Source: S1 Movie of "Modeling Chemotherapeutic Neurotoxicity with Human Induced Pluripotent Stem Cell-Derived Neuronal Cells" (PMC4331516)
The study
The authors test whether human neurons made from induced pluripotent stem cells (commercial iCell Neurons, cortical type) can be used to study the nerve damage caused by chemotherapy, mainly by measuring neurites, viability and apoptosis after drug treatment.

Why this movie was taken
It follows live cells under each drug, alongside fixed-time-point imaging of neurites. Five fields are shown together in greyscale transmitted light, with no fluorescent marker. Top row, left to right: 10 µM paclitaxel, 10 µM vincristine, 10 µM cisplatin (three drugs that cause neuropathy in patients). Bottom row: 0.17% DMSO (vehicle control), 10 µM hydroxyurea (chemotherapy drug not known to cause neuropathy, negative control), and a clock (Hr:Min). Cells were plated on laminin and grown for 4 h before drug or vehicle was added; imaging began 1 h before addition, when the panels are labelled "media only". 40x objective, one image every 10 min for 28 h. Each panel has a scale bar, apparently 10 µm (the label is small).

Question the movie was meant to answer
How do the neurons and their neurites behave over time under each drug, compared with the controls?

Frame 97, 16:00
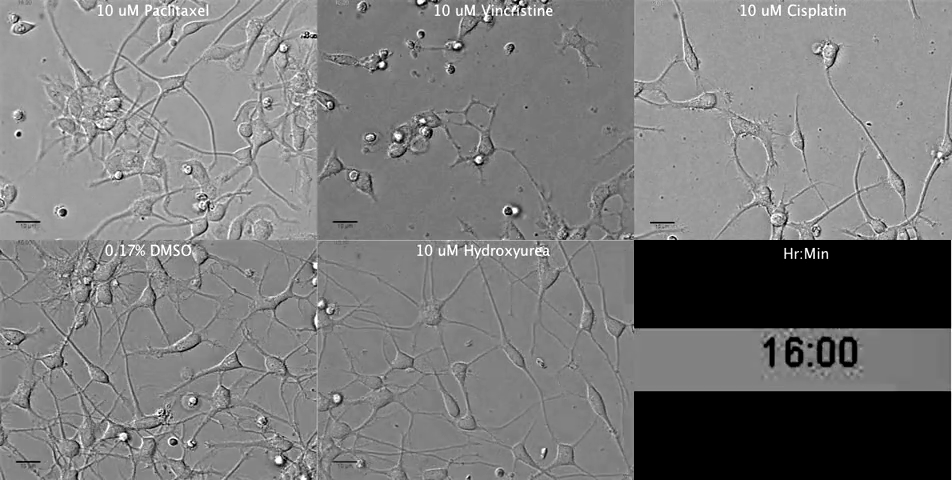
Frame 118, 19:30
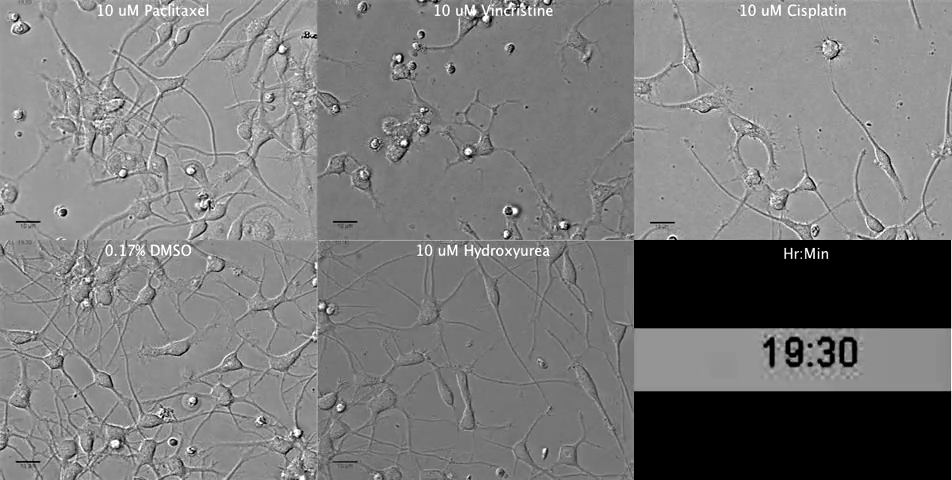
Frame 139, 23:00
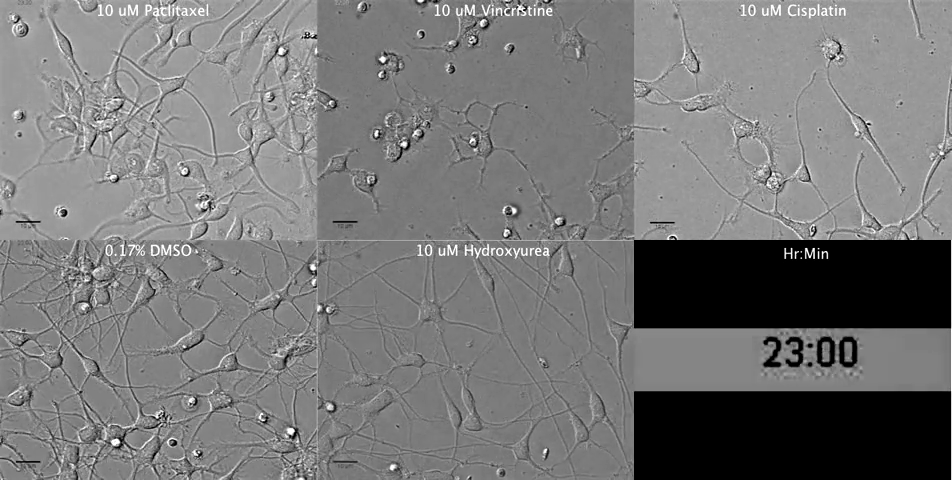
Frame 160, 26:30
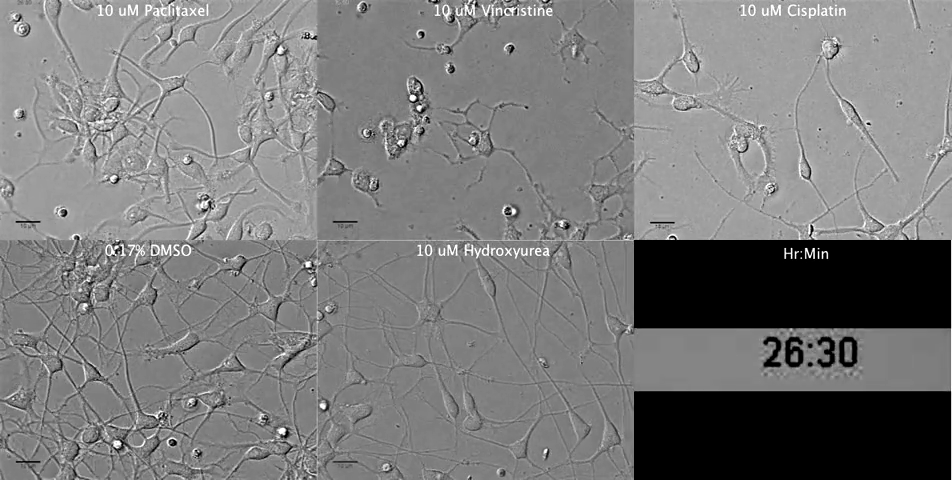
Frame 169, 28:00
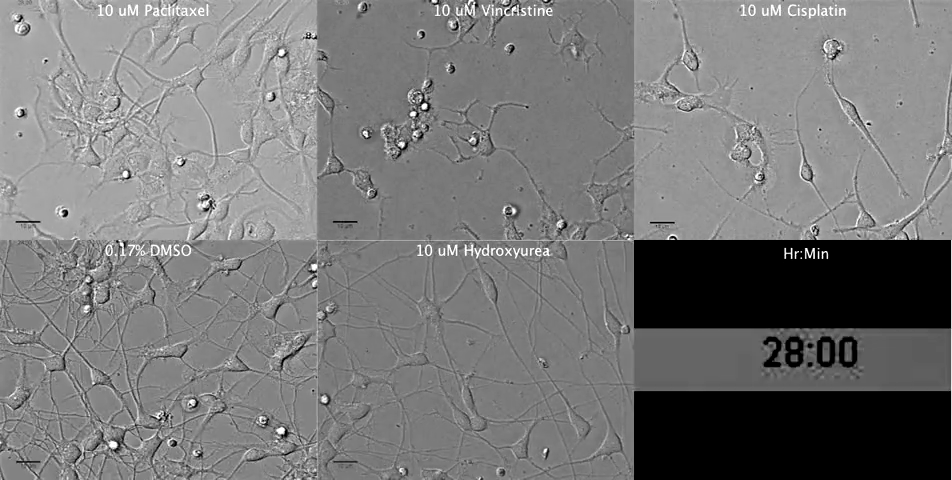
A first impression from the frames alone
A soma travels along its neurite although paclitaxel holds the rest of the field nearly fixed. From about 18:50 to 25:10 one soma slips out of a clump, becomes spindle-shaped on its neurite and reaches the top of the field, while the main shafts around it hardly change. Late in the movie the central branched soma also shifts about 8 µm sideways. This suggests that soma transport needs less microtubule turnover than neurite advance does. Motors may run well on stabilised tracks, or actomyosin may push the soma from behind. The late onset could also reflect adaptation or drug loss.

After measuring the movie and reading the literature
One neuron's body still migrates under paclitaxel
In 10 µM paclitaxel, 1 of 16 followed human neurons pulled its cell body out of a clump late in the movie and moved it along its own neurite in two jumps, much as neurons in the hydroxyurea field do; why it moved was not tested.

A young neuron often moves by keeping its long process in place and sliding its cell body along it in jumps. Does one neuron doing so in the paclitaxel field say something special about microtubule turnover? The tests that would answer this (replicates, paired tip and soma tracking, inhibitors, drug measurement) cannot be run here, so cause and mechanism stay untested.

What is seen: 1 of 16 followed paclitaxel somata made a long trip. It sat on the upper edge of the clump from the first usable frames, with its neurite already running to the top of the field. It left in two jumps, 21 px in 40 minutes from frame 118 and 25 px in 50 minutes from frame 143, with a slow phase of about 3.5 hours between. Travel is about 70 px, near 28 µm if the printed bar is right. A process stays behind, joined to the clump. Drift is about 1 px.

The movement looks ordinary. In the hydroxyurea field one checked soma travels about 123 px along its own neurite in two bursts, peaking near 31 px/h; the paclitaxel jumps are about 30 px/h. Trips of at least 25 px were made by 6 of 13 hydroxyurea somata and 2 of 17 in DMSO. So long trips are rarer in paclitaxel than in hydroxyurea, but not distinguishable from DMSO. The tracker missed this cell and slipped on others, so the counts are approximate.

Several measurements go against a bold reading. The movie gives no soma-versus-tip statistic. Neurites are not all held: thin processes appear beside the clump from about frame 95. The slow phase and second jump argue against a single push or recoil, but tension with stepwise release is not excluded. Field-wide similarity does not fall before frame 160, which argues against general recovery, though not against a change in one cell. The leading tip lies at the image edge.

The central soma's 8 µm shift is real but falls at frames 165-169, after an abrupt field-wide change at frames 163-164. It should not be pooled with the first event.

The paper uses the movie only for neurite thickening, slowed outgrowth and retraction; Figs 1 and 2 show fixed-time morphology. Saltatory soma movement is well known. The nearest paper I opened cites a study in which stabilising microtubules halted rear propulsion; I could not open that study.

Verdict: a true single event, best read as normal somal translocation occurring in one cell under paclitaxel.

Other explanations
1. Passive recoil or pull by the stretched leading process alone: 10%. For: the leading end looks stationary while the soma approaches it. Against: a 3.5 h slow phase then a second jump with no visible clump change; simple recoil predicts one decaying movement. Stepwise loss of adhesion could still produce two jumps.

2. Push by the clump alone: 5%. For: clump cells rearrange. Against: the second jump begins about 40 px clear of the clump.

3. Soma transport selectively spared by paclitaxel: 5%. For: one mover at a speed like one hydroxyurea mover. Against: 15 of 16 followed somata moved at most 14 px by tracking, some processes still grow, and no tip comparison was made.

4. Drift, splice or mistaken identity: 2%.

5. Other or unknown: 3%.

Contributor, not exclusive: late adaptation or drug loss, about 20%. For: late onset, late thin processes, late lamellae. Against: 1-h-lag similarity does not fall before about f160 (0.77 in the first block, then 0.82-0.85). A change in one cell would not show in this field-wide measure, and drug was not measured.

Central soma: release of its lower-left process or a late dish disturbance, about 65%; untested.

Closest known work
NEAREST OPENED: PMC4245908 (microtubules in axophilic GnRH neuron migration). Same: the role of microtubule dynamics in moving the nucleus, which it calls controversial. It cites Martini & Valdeolmillos 2010 for propulsion from the rear being halted when microtubules are artificially stabilised, and He 2010 for faster migration after depolymerisation. Differs: no human iPSC neurons in long paclitaxel. The cited result runs against the first reader's idea.

PMC7490296 (opened; review): same saltatory translocation and its forces; no paclitaxel passage found by the word search.

PMC4366522 (opened passages): Cenpj knockdown gives more stable microtubules and slower neuronal migration; genetic, mouse cortex.

PMC4331516 (source, opened): same movie; no soma movement reported.

PMC11790904 (opening in search only): membrane tension induces somal translocation.

NOT OPENABLE: PMC6634617, PMC6634710, PMC1199551, PMC2000450, PMC3084678.

LEFT AS NEW: one example of saltatory soma movement in a human iPSC-derived neuron during nominal 10 µM paclitaxel.

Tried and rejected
Drift, repeated frames and mistaken identity: tested, rejected. NCC tracking of the moving soma: failed (it stayed on the clump), replaced by a kymograph. Field-wide late recovery: no fall in 1-h-lag similarity up to about f160. My earlier wording that paclitaxel suppresses soma movement is withdrawn: 1/16 against 2/17 in DMSO does not show it. Ten title-and-abstract searches found no paper on soma translocation of human neurons in paclitaxel; a limited search. Not run: paired tip-and-soma statistics, manual retracking of every soma.

